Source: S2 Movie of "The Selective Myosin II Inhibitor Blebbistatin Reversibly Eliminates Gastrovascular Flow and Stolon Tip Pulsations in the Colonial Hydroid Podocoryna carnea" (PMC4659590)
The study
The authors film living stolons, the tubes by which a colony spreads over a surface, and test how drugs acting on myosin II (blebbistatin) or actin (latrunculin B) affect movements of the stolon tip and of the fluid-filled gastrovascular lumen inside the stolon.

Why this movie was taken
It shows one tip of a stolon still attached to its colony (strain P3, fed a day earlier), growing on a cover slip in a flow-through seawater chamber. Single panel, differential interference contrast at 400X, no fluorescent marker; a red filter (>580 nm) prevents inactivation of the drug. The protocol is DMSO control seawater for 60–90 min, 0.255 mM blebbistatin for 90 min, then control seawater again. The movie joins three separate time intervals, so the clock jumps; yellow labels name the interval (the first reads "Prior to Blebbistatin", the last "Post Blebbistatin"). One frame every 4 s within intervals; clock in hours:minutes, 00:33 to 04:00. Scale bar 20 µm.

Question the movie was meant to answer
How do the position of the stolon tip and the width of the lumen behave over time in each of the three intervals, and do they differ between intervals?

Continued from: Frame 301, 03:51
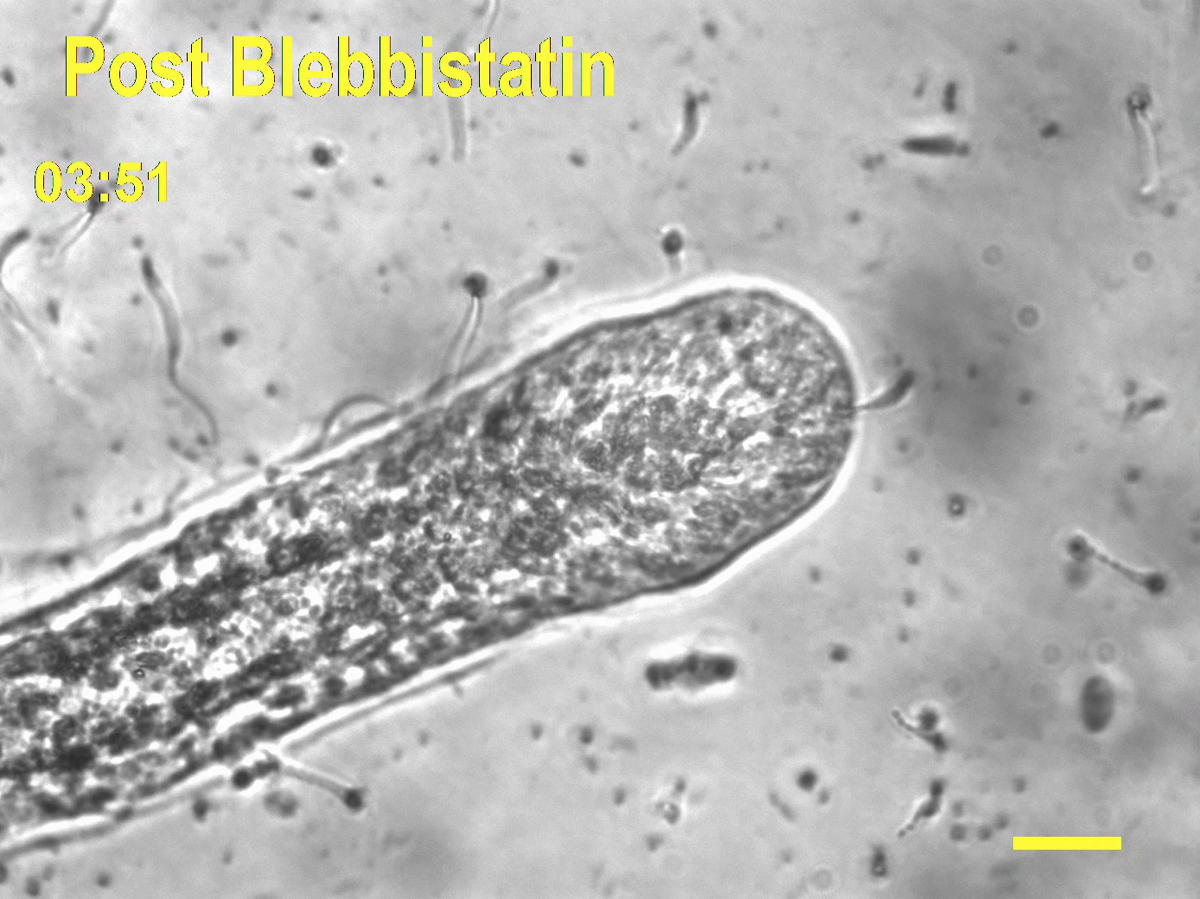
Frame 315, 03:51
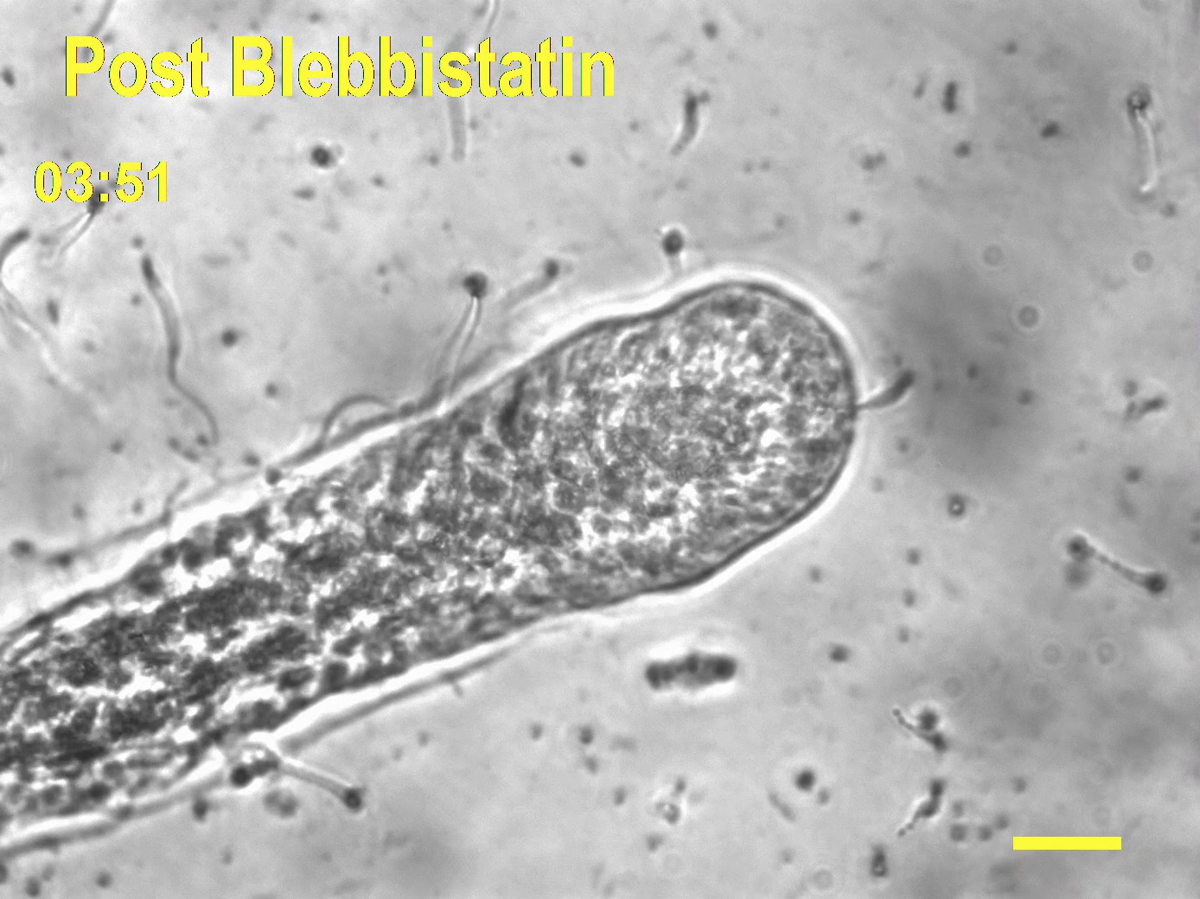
After drug washout the stolon closes its lumen, the first clear luminal swing since blebbistatin. Over roughly a minute the dark cell rows bordering the lumen converge steadily, reducing the granule-filled channel between them to less than half its width, a thin broken seam. The neck also draws inward by about 5 µm, widening the gaps beside the perisarc, mostly late in the interval. The apex moves forward by just under 1 µm, while tissue deeper in the cap moves about 3 µm tipward, as in control emptying phases where the tip crept forward before it retracted.

Tube and lumen shrinking together suggests lost fluid volume, probably drained back toward the colony, although I can follow no particle showing backflow; some tissue or fluid may also be squeezed into the cap. Recovered myosin II could drive this by contracting the stolon epithelia, or by restoring pumping elsewhere in the colony; passive recoil as pressure falls would look similar.

The re-expansion I credited to washout therefore partly reflected the filled phase of a movement, and perisarc gaps alone do not mark the drug state. One closure shows motility has returned, not yet a rhythm.

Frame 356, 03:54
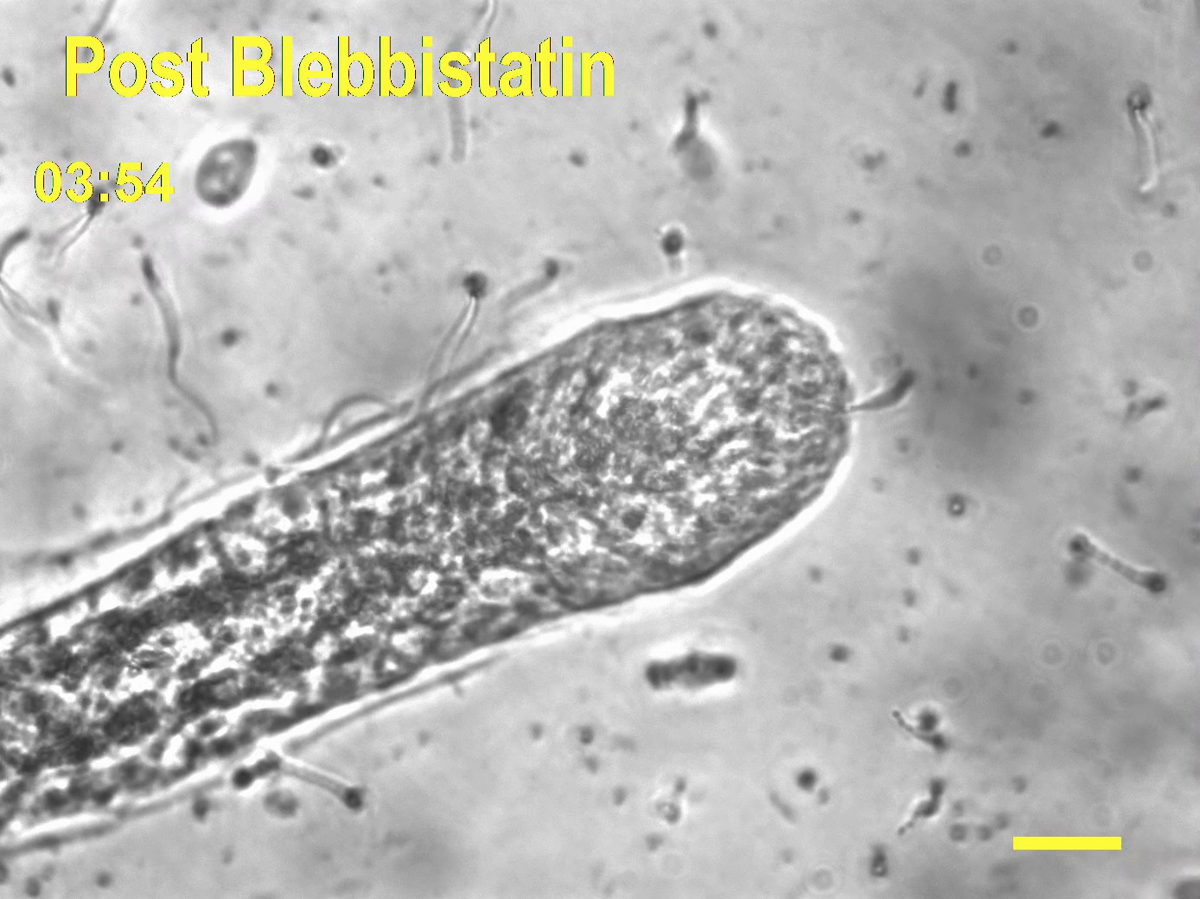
The stolon completes a lumen cycle and a clear tip retraction. For about the first minute the remaining pale seam breaks up and coarse, dark cells crowd the neck core. Over the next two minutes the dark bordering rows part, and a channel filled with pale, granular material widens between them, fading before the cap. Fluid returning from the colony could push the endoderm apart, but a dark oval body in the new channel is not carried tipward, so local relaxation or shape change of the lining cells remains possible.

The apex stays put during closure, then withdraws about 3–4 µm over roughly a minute and a half, starting just as the lumen begins to reopen; a bright gap opens along the cap's leading edge, and it has only begun to turn forward. Tissue inside the cap moves colonyward by 6–8 µm. That order resembles strong control pulses, and the swing is more than half as large, but the withdrawal takes nearly three times as long. Wide-lumen phases are now about 4 minutes apart, close to the control rhythm. Luminal cycling and tip retraction have thus both returned, supporting reversible myosin II inhibition.

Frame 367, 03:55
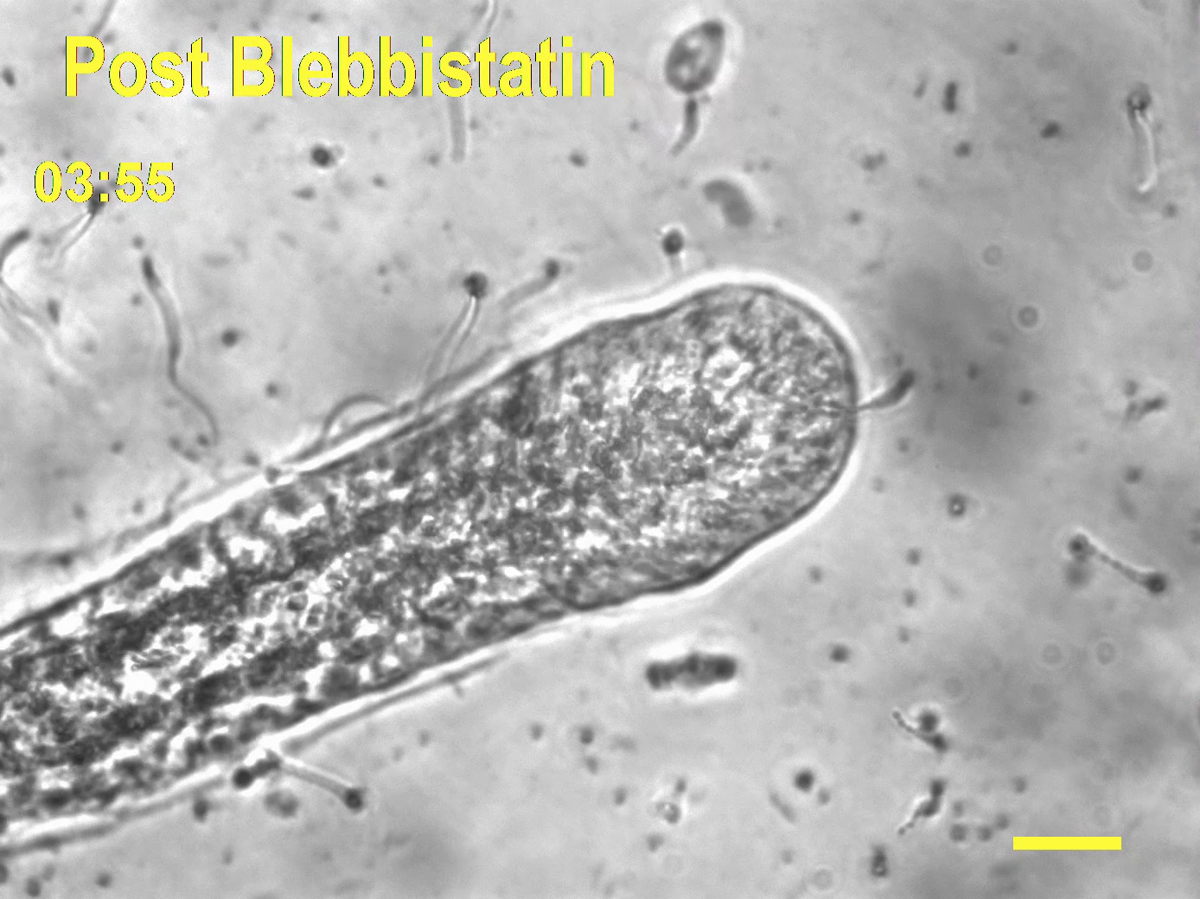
The stolon pushes its cap forward as its refill spreads distally, well into the first visible tip-and-lumen pulse since washout. Over about 40 s the colony-side channel stays open between its dark bordering rows, while a granule-filled core becomes more continuous toward the cap's base, where coarse rounded cells had crowded it. The apex advances about 2 µm and tissue through the cap moves 2–3 µm tipward against fixed debris, filling the bright gap at the cap's leading edge. A dark body in the wall at the cap's base shifts about 1–2 µm tipward, so tissue behind the cap moves with it.

Outer neck width changes little. Fluid reaching the cap could stretch cap tissue that had shortened, though active endodermal relaxation or cap-cell spreading would look similar.

Tip pulsation has therefore returned: this advance recovers most of the 3–4 µm withdrawal before it. It is slower than the strong control pulses, which re-extended 5–6 µm in 12–30 s. One pulse cannot show whether recovery is incomplete, because weak pulses also occurred in control.

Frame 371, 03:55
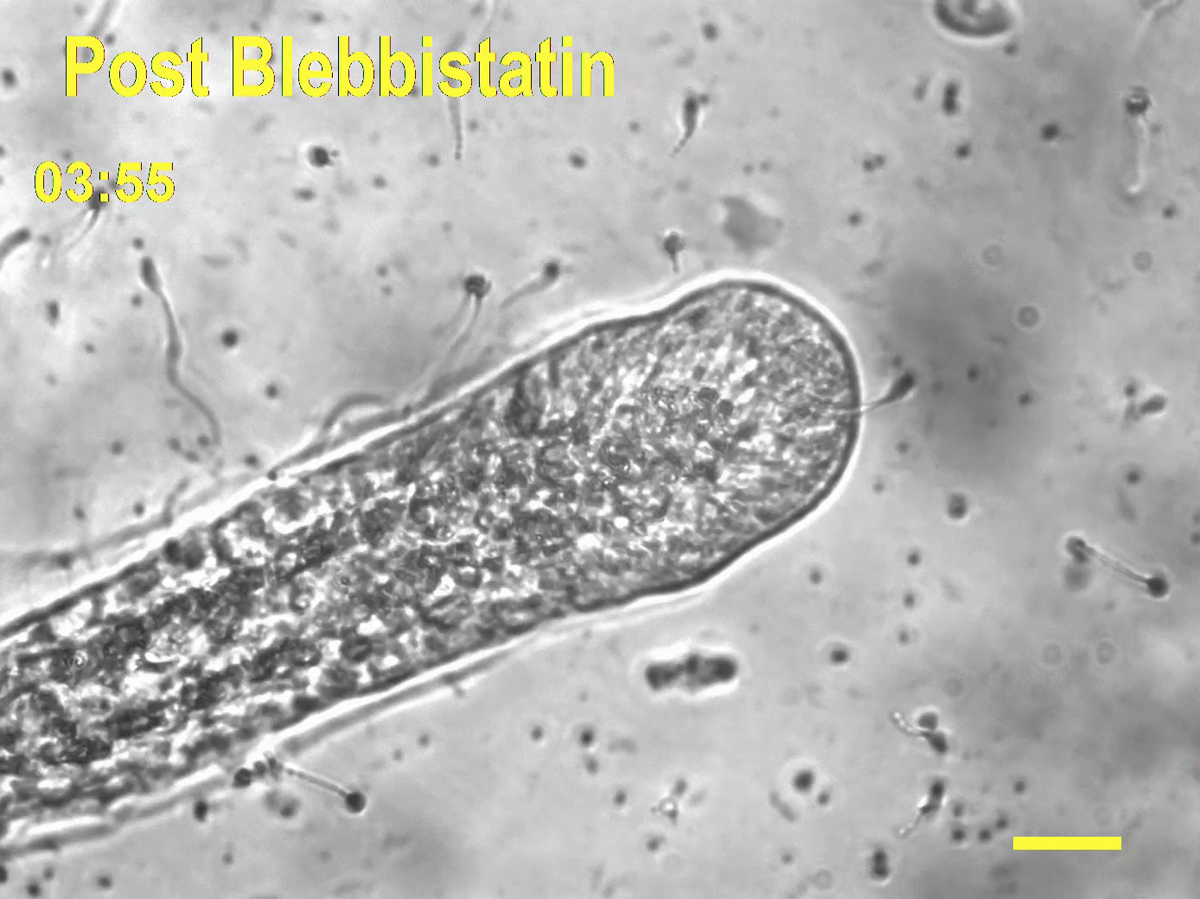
The stolon moves little in about 16 s, but its tip is still in the advancing part of the pulse: the apex gains well under 1 µm, tissue in the cap moves about 1 µm tipward, and the neck borders barely move. Most of the apparent change inside is refocusing, since fixed debris changes with it, so I do not read the dimmer colony-side channel as emptying. Its dark bordering rows are recognizable again at the end.

The other focal levels show the cap's construction. Elongated bright and dark streaks fan toward its surface, probably tall ectodermal cells or their boundaries, around a core of rounded bodies about 3 µm across. The dark body at the cap's base resolves as an outlined, elongated structure reaching inward from the wall, perhaps a nematocyst-bearing cell, and stays in place.

At some levels the recovered stolon looks as crowded and channel-free as it did in blebbistatin, so a missing channel alone was weaker evidence of lumen collapse than I suggested; the absent rhythmic swings remain firmer.

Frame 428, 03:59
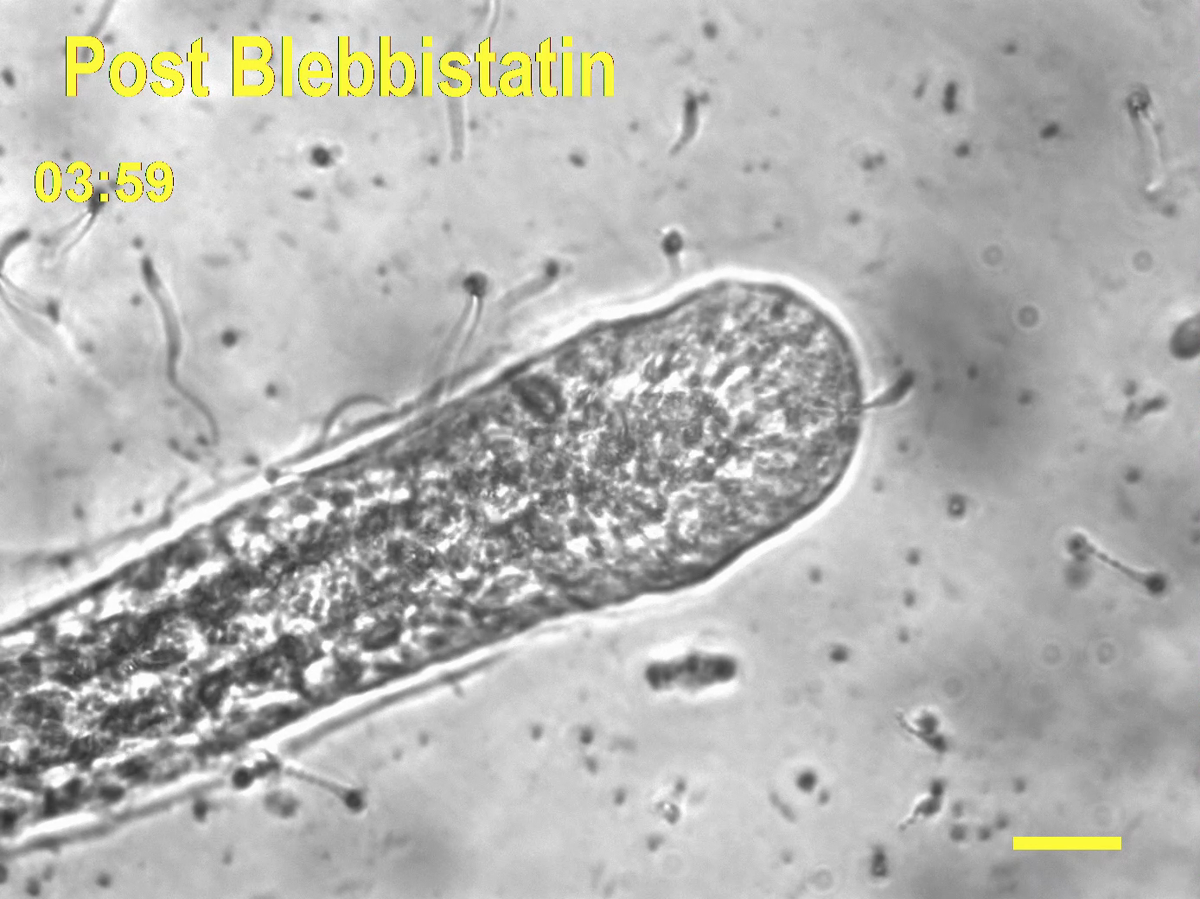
After washout the stolon runs through a second full lumen cycle in just under four minutes, so luminal rhythm, not just a single movement, has probably returned. During the first minute or so the dark rows bordering the lumen break up and dark, rounded cells crowd the neck core. The rows then separate again over the next two minutes, and a granule-filled channel re-forms between coarse flanking cells, fading before the cap.

The tip follows in the same order as before. It creeps forward about 1 µm while the lumen closes, withdraws 2–3 µm over about a minute and a half as the lumen reopens, leaving a bright gap at the cap's leading shoulder, then advances about 2 µm; net gain is about 1 µm. Tissue in the cap swings farther, by 4–8 µm, and the dark oval body at the cap's base shifts tipward late in refilling, so the cap moves with the wall behind it.

Returning fluid could push that tissue, though active shape change in the endoderm remains possible. Two pulses in step with the lumen show that rhythmic tip movement has returned too, larger than the weak control pulses but smaller and slower than the strong ones.

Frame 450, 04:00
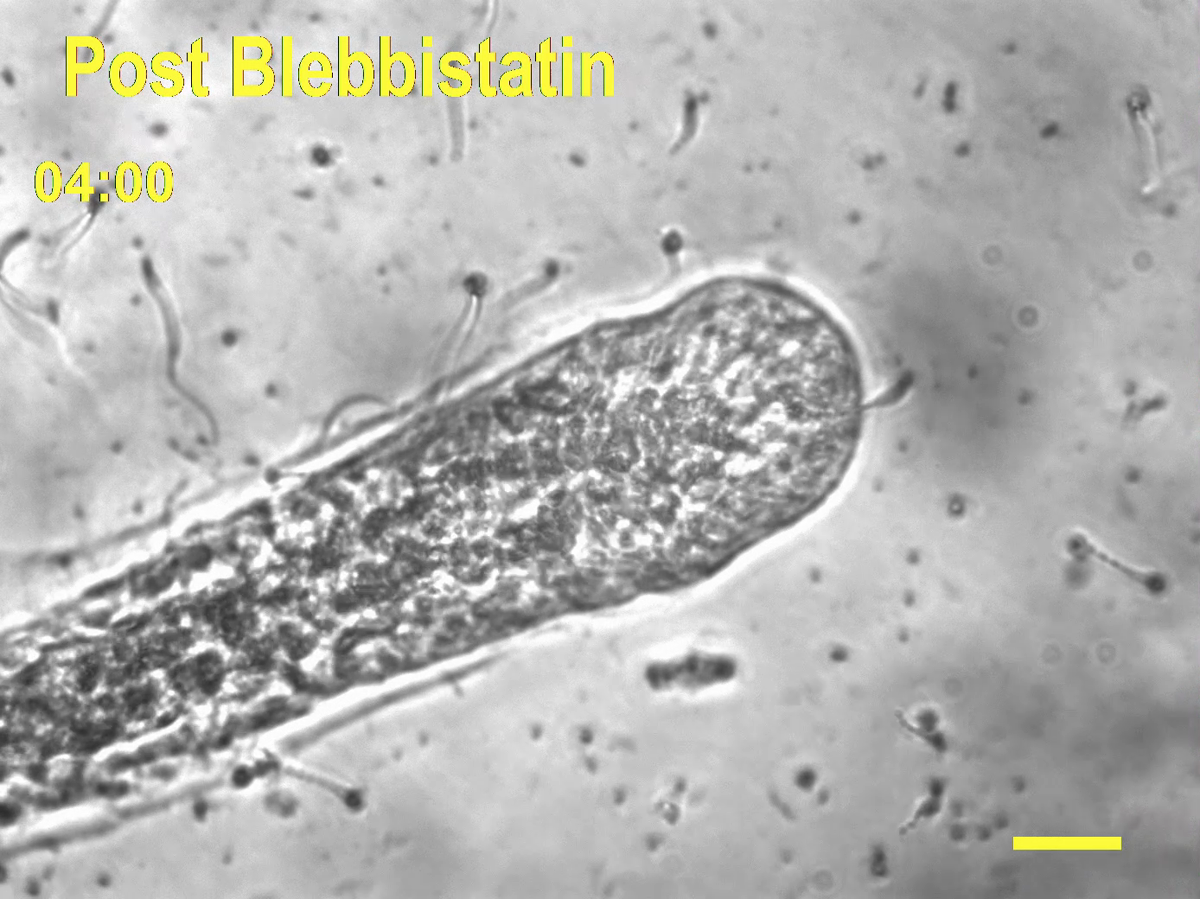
The stolon empties its lumen again over roughly 80 s, starting a third closure since washout. The granule-filled channel on the colony side is lost mostly in the first half: the dark bordering rows converge, a large dark cell in one row moves several micrometres toward the midline, and rounded endodermal cells crowd the core. The core then changes little, so closure slows once the walls meet. Neck tissue also draws slightly away from the perisarc, as in the first closure after washout, which suggests lost fluid volume. The endoderm may be squeezing fluid out or recoiling as pressure from the colony falls, and no particle shows backflow.

The apex stays within about 1 µm, again consistent with retraction lagging closure, but the record ends before any withdrawal could follow.

Luminal cycling thus ran in control, was absent in blebbistatin and returned after washout, supporting a reversible need for myosin II somewhere in the stolon or colony. Tip swings returned with it, at 2–4 µm against 5–6 µm in strong control pulses, and each withdrawal took nearly three times as long, perhaps because washout was incomplete or because the rhythm also varies with time since feeding.

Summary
The stolon is a two-layered tube whose endoderm surrounds a fluid-filled lumen continuous with the colony. In control seawater (clock 00:33 counting down to 00:24), the lumen opened and closed about every 3.5–4 minutes; the dark cell rows lining it swung between roughly 10 and 25 µm apart. As it narrowed, the endoderm thickened inward and the colony-side tube lost several micrometres of outer width. In strong pulses the tip withdrew 4–6 µm in 16–30 s, then advanced 5–6 µm as the lumen refilled, gaining about 1 µm per pulse. Weaker pulses moved the tip about 2 µm or less.

In blebbistatin (02:26–02:35), the lumen did not cycle: its bordering rows stayed a nearly constant distance apart. The neck had drawn away from its perisarc and was crowded with rounded bodies. The tip was nearly still, apart from one slow slip of about 1.5–2 µm and its recovery. After washout (03:51–04:00), the layered wall was visible again, the lumen cycled about every 4 minutes, and the tip swung 2–4 µm in step with it, more slowly than in control.

These results suggest that pulsation reversibly needs myosin II. Endodermal muscle fibres run along Podocoryna stolons to the tip, and their contraction could shorten the stolon and close its lumen [PMC3743812].

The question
The movie answers it for this stolon. Before the drug, the tip oscillates and gains ground while lumen width cycles (00:33–00:24). In blebbistatin, rhythmic tip movement is lost and lumen width is steady, with a single weak slip and return (about 02:28–02:32) and no net advance. After washout, lumen and tip both oscillate again (03:51–04:00), with a net gain of about 2 µm. The intervals therefore differ, and the change is largely reversible.

This movie alone cannot say whether myosin II acts in the stolon or in the polyps that pump its fluid. In the paper's companion movie of an isolated tip, the tip pulses about every 4 minutes without the colony and becomes nearly still in blebbistatin, which points to a local motor for at least the tip. Lumen width in the drug is less certain at the base of the cap, where crowded tissue hides its borders. One stolon, short excerpts and an uncertain clock zero prevent statistical comparison or recovery timing.

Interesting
1. In blebbistatin the cap slipped about 3 µm colonyward and returned over about 4 minutes (02:28–02:32) while the lumen stayed steady. Residual myosin II activity, elastic recoil or a faint pressure change could explain it. Confidence is high that it moved, low about cause. Test: raise the dose, or add latrunculin B, and track cap cells.

2. After washout the tip recovered much of its swing but not its speed: withdrawals took about 85 s against about 30 s in strong control pulses, and re-extension was also slower. Partly inhibited myosin II, weaker fluid supply or elapsed time since feeding could do this. Confidence is moderate, with two pulses seen. Test: film longer washouts and vehicle-only stolons over the same hours.

3. Inner tissue slid 4–6 µm lengthwise before a small tip withdrawal (control, around 00:28), and neck tissue separated from the perisarc, most strongly in blebbistatin. Shear between layers could transmit force to the tip, and separation could report low pressure or lost adhesion. Confidence is moderate for the movements, low for mechanism. Test: label both epithelia and perisarc, then vary luminal pressure.

